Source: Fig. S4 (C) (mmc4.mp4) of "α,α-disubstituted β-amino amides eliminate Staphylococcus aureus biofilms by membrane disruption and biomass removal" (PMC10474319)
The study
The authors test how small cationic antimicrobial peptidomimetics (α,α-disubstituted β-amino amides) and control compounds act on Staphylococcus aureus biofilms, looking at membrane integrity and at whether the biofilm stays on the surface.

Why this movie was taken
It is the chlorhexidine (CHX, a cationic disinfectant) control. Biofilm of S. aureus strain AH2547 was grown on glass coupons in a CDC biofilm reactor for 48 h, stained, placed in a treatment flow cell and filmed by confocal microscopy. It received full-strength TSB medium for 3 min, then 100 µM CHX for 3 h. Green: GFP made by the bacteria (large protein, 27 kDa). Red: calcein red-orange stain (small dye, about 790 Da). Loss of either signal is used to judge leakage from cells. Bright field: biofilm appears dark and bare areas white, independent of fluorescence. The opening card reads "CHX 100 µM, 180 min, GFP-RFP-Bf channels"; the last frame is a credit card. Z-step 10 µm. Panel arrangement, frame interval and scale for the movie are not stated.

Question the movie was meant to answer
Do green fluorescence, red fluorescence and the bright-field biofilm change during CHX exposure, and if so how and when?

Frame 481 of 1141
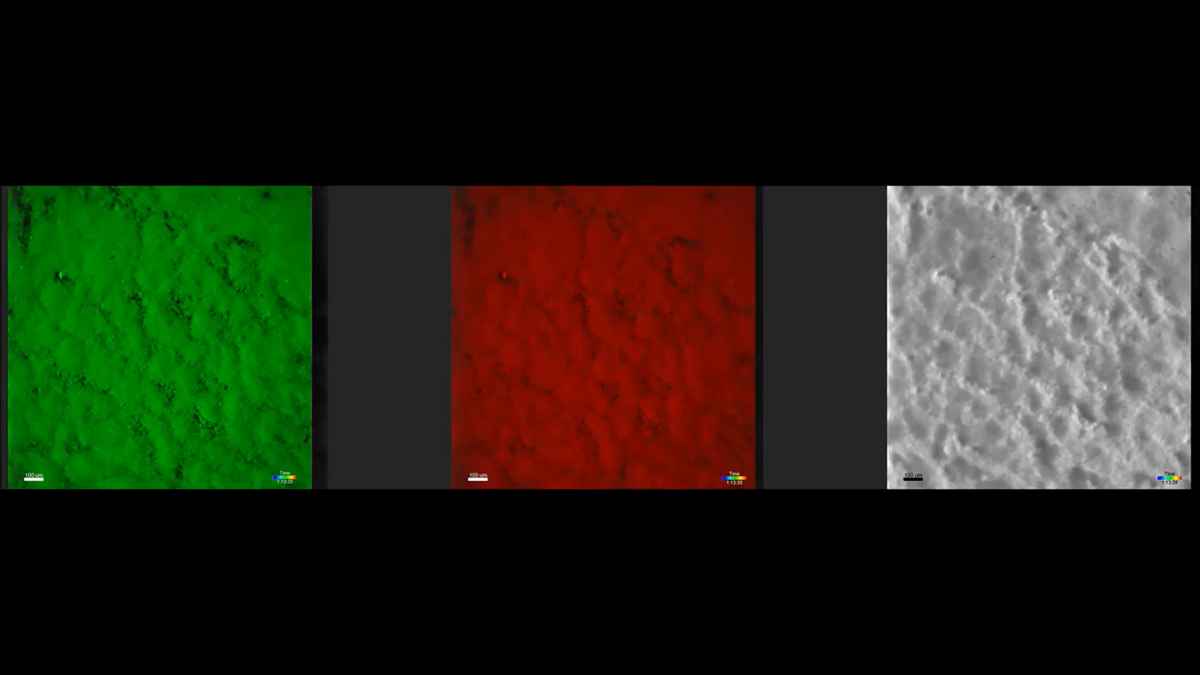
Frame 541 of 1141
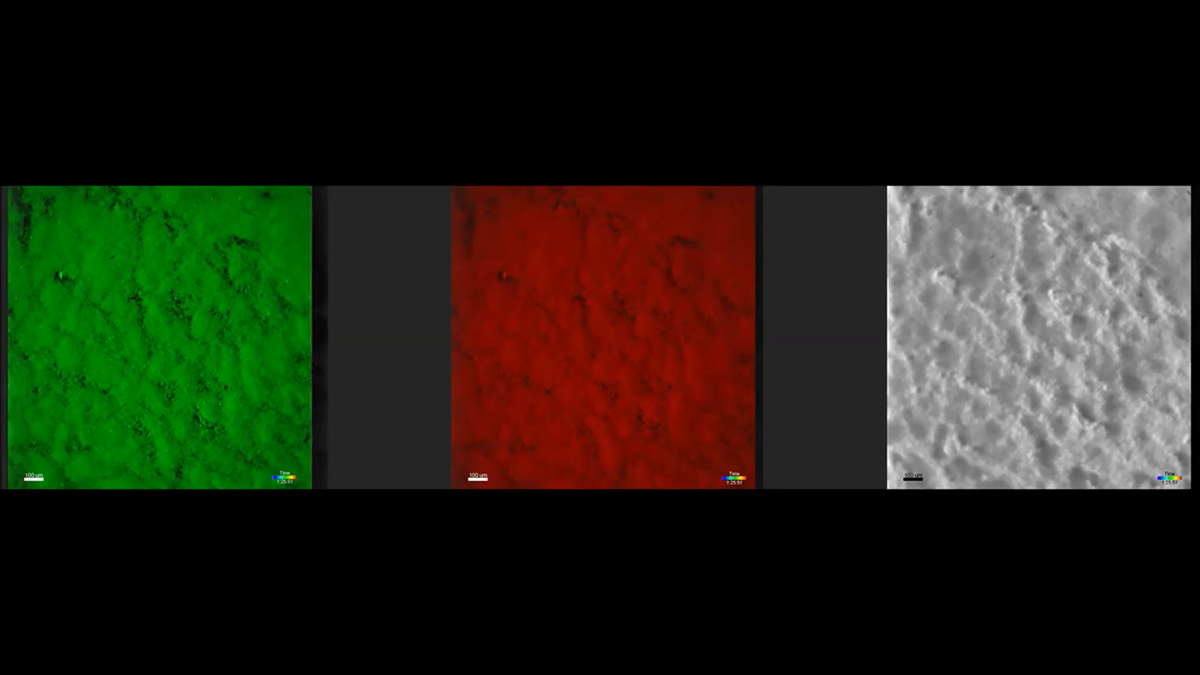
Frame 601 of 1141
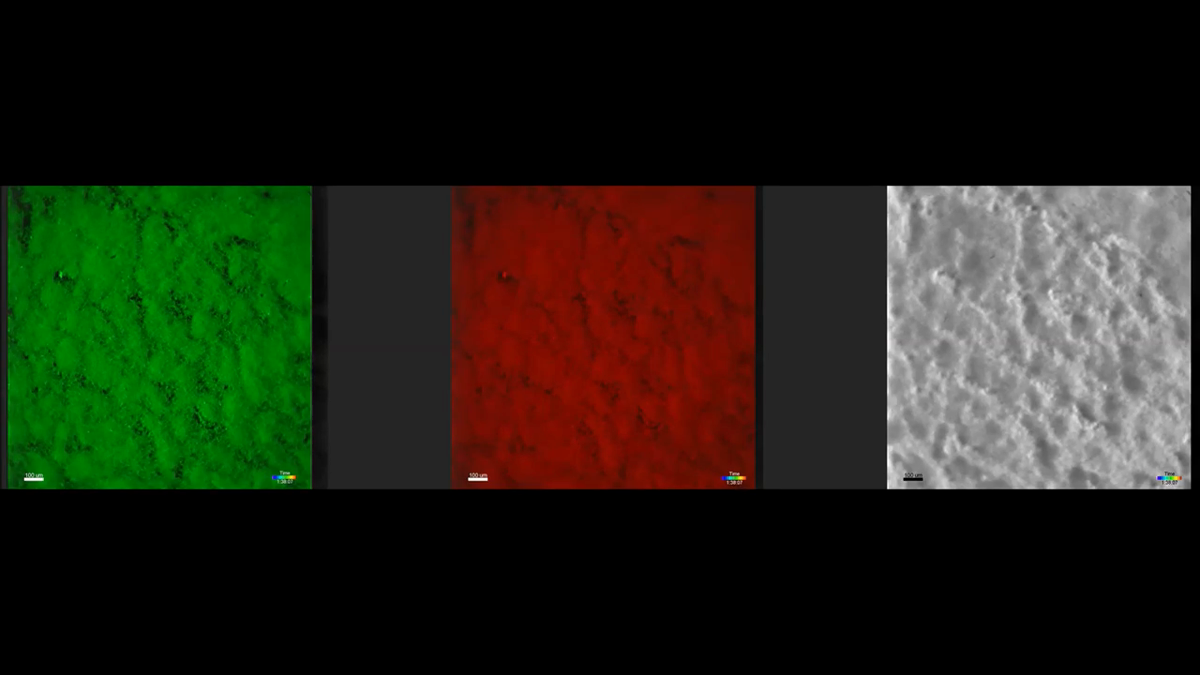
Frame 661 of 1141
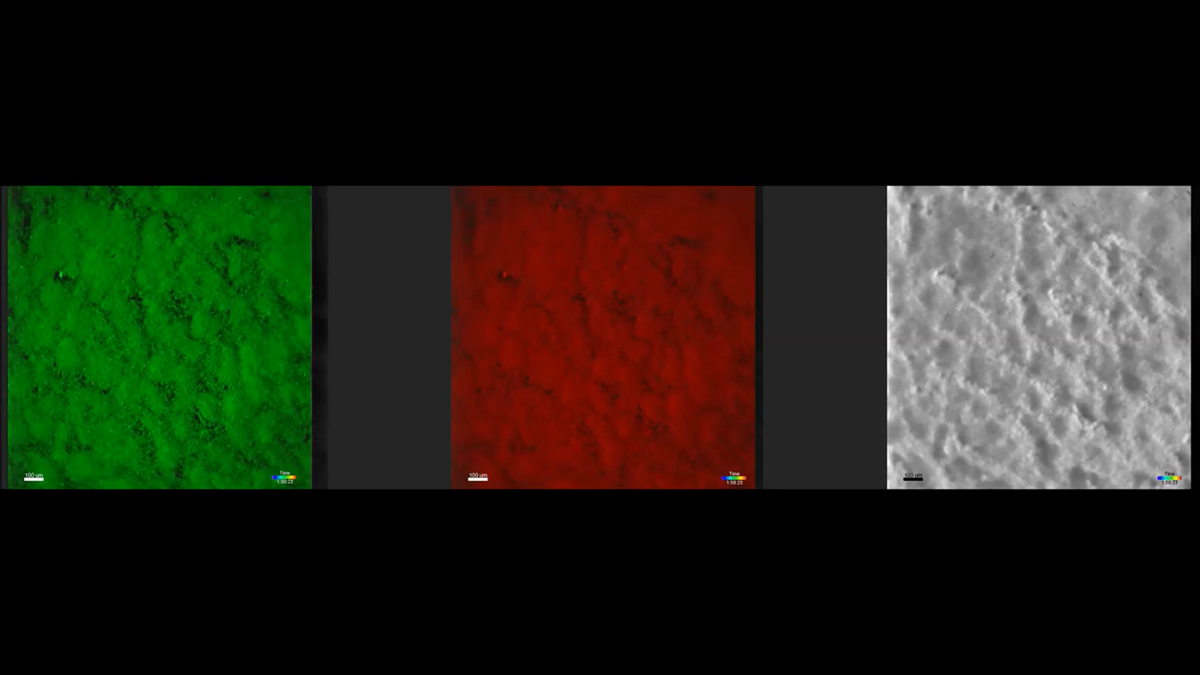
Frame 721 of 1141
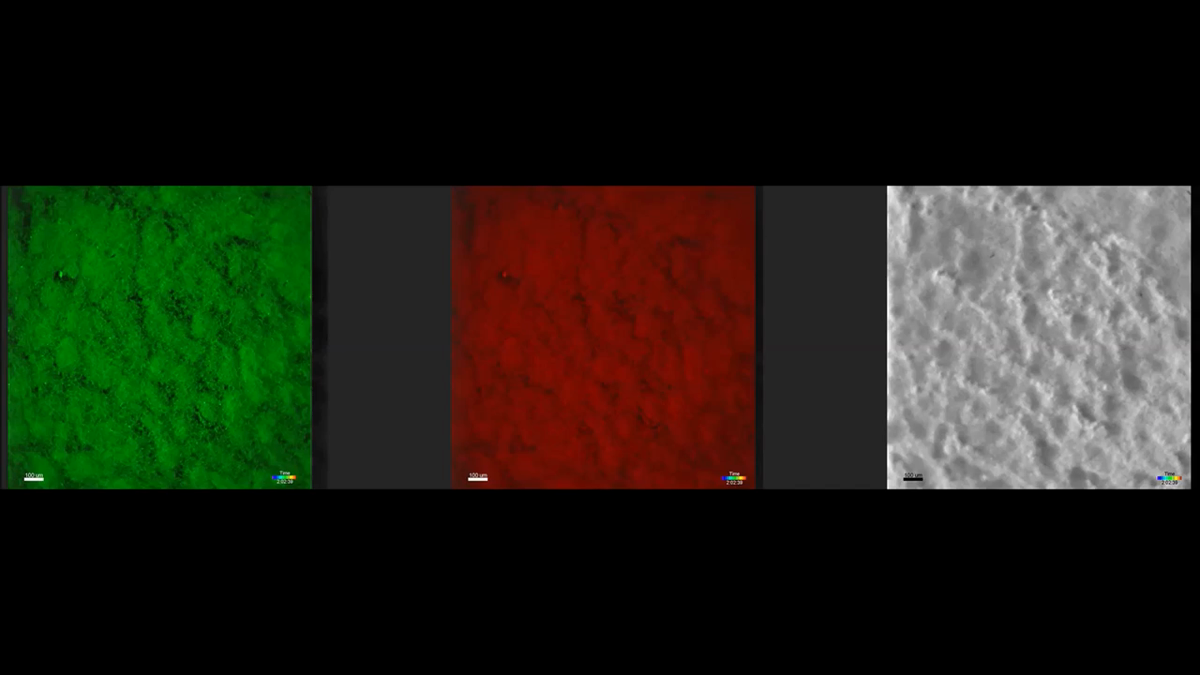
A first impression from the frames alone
The large protein reporter fades from the crevices outward while the small dye does not. From about 70 min GFP dims first along crevices, then on flanks and mound tops. Calcein dims smoothly, with no lead at the crevices. Notes put displayed loss by about 146 min at 31% GFP and 32% calcein, against 13% and 28% in the untreated biofilm, so the treatment-associated excess is almost all in GFP. Simple leakage should release a dye of about 790 Da before a 27 kDa protein. Inference: GFP may be altered in place (acidification, denaturation, clumping), or chlorhexidine may pair with the anionic dye and hold it in cells or matrix. If so, reporter size alone would not rank lesion size for this drug.

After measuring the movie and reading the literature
Green reporter fades first in biofilm crevices
In the single chlorhexidine movie the green protein signal of a staphylococcal biofilm faded slightly earlier in crevices than on mounds, while the red dye showed the same lead only weakly and mainly at the start; whether this reflects leakage, altered protein or the way the movie was rendered was not tested.

Cause is untested here: there are no raw stacks, outflow samples or replicates, and the four movies are one field each, shown as blended renderings.

Seen in one chlorhexidine movie: GFP fades slightly earlier in crevices. Between 1:01 and 2:02 crevices kept 0.90 of what mound tops kept (0.887-0.914). Calcein is not free of this. At onset it has about half the GFP lead per unit loss, and in both channels the lead shrinks later. Nor does calcein simply decay: its loss slows to about 1% per 10 min, then rises to about 4% in the windows where GFP accelerates.

The quoted percentages are right as display values. Subtracting untreated loss is weak evidence: one field each, different starting brightness, nonlinear display.

The count is 2 of 4. A3 repeats the GFP-favoured lead, but only after voids are excluded (a check gave the reverse), and brightness matching removes it. Chlorhexidine keeps about 60% of its gap after matching. Untreated shows no GFP-favoured lead mid-movie; penicillin reverses it in both channels. The late untreated dimming, with both channels falling alike, gives a small GFP-only gap, so display contributes. Compression does not create the contrast.

I favour, at about even odds, a shared late loss of both reporters that begins a little earlier in crevices, with calcein's share masked by dye loss also seen untreated. Several measurements go against it. GFP keeps falling after two hours while calcein slows. Calcein texture stays flat where GFP becomes granular, and re-encoding shows compression is not the reason. A3 has an early GFP gap with none in calcein. The untreated field also dims jointly late on, so joint fading is not proof of leakage. GFP altered in place therefore stays possible, as does dye retention; the slow calcein phase at 25-60 min is its best hint. The first reader's inference is neither shown nor excluded.

The source paper is the nearest work opened. It reports joint fading with A3, a similar weaker effect with chlorhexidine, rougher topography and no dispersal. Fig. 6 shows crevice specks increasing; the supplement text adds no analysis of these videos. Ten searches and two opened neighbours gave no identical report. What remains new is a modest spatial order in a single field, worth checking in raw stacks but not a basis for rejecting reporter size as a guide to lesion size.

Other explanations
(1) GFP altered in place (acidification, denaturation, clumping), about 20%. For: GFP excess over untreated, continued GFP loss after 721, persistent granular GFP texture. Against: calcein accelerates with GFP; similar granularity arises in A3 before it vanishes (0.049 -> 0.069). Quenching and leakage cannot be separated here.
(2) CHX holds the anionic dye, about 8%. For: calcein loss at 241-421 (about 1 %/10 min) is slower than untreated (2.3-4), and slows again late. Against: fast calcein loss as CHX arrives (7.4), renewed acceleration later, and a GFP-only lead in A3; A3 is also cationic, so that is not decisive.
(3) Rendering alone, about 15%. For: grey backdrop shows through the GFP panel in crevices first (0.03 -> 0.07, tops 0.003 -> 0.018); dim regions lose more GFP (-0.23 against -0.19 log units); A3 gap vanishes on matching. Against: residual matched CHX gap; the gap per unit loss peaks at onset.
(4) Compression, under 5%: re-encoded red copies of the GFP panel kept the lead (crevice 0.71-0.72, top 0.76-0.77 at frame 721, 3 of 3 qualities).
(5) Focus or illumination change: a small remainder. Bright-field mean rises 149.9 -> 155.1 from 481 to 1017, which no test assigns to biomass, optics or contrast.

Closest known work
Nearest opened: PMC10474319 (source), same movie and two-reporter logic, joint fading reported; left as new is only the modest crevice-first order in GFP and the weaker onset lead in calcein. PMC9186159 (opened, passages): CHX on adhering GFP S. aureus, gradual irreversible wall deformation by surface-enhanced fluorescence, nearly 50% membrane-damaged; no biofilm relief and no second cytosolic dye in the passages read. PMC7700140 (opened, passages): time-lapse flow-cell imaging of biofilms under disinfectants including CHX products, PI rise over tens of minutes; no GFP/calcein comparison in the passages read. PMC3350502 (abstract opening only): CHX dents on B. subtilis and E. coli walls. Calcein-loss time-lapse studies of biocide patterns in staphylococcal and oral biofilms (Davison; Takenaka) are recalled from memory; two searches did not return them, so they are leads, not tests.

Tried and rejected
Drift and channel offset (registered). Noise (bootstrap; texture persists). Regression to the mean (relief for each channel taken from the other). Backdrop show-through (subtracted: GFP lead stays, a small calcein lead appears). Compression (does not erase a crevice lead, nor explain the flat calcein texture). One fixed brightness-to-display curve (explains A3, about 40% of CHX). A3 first came out reversed with voids included (retained ratio GFP 1.56, calcein 1.63); only near-opaque pixels give the GFP lead, a selection made after seeing that. Untreated late frames are not a biological baseline: the field dims from one side and blanks near frame 1017.

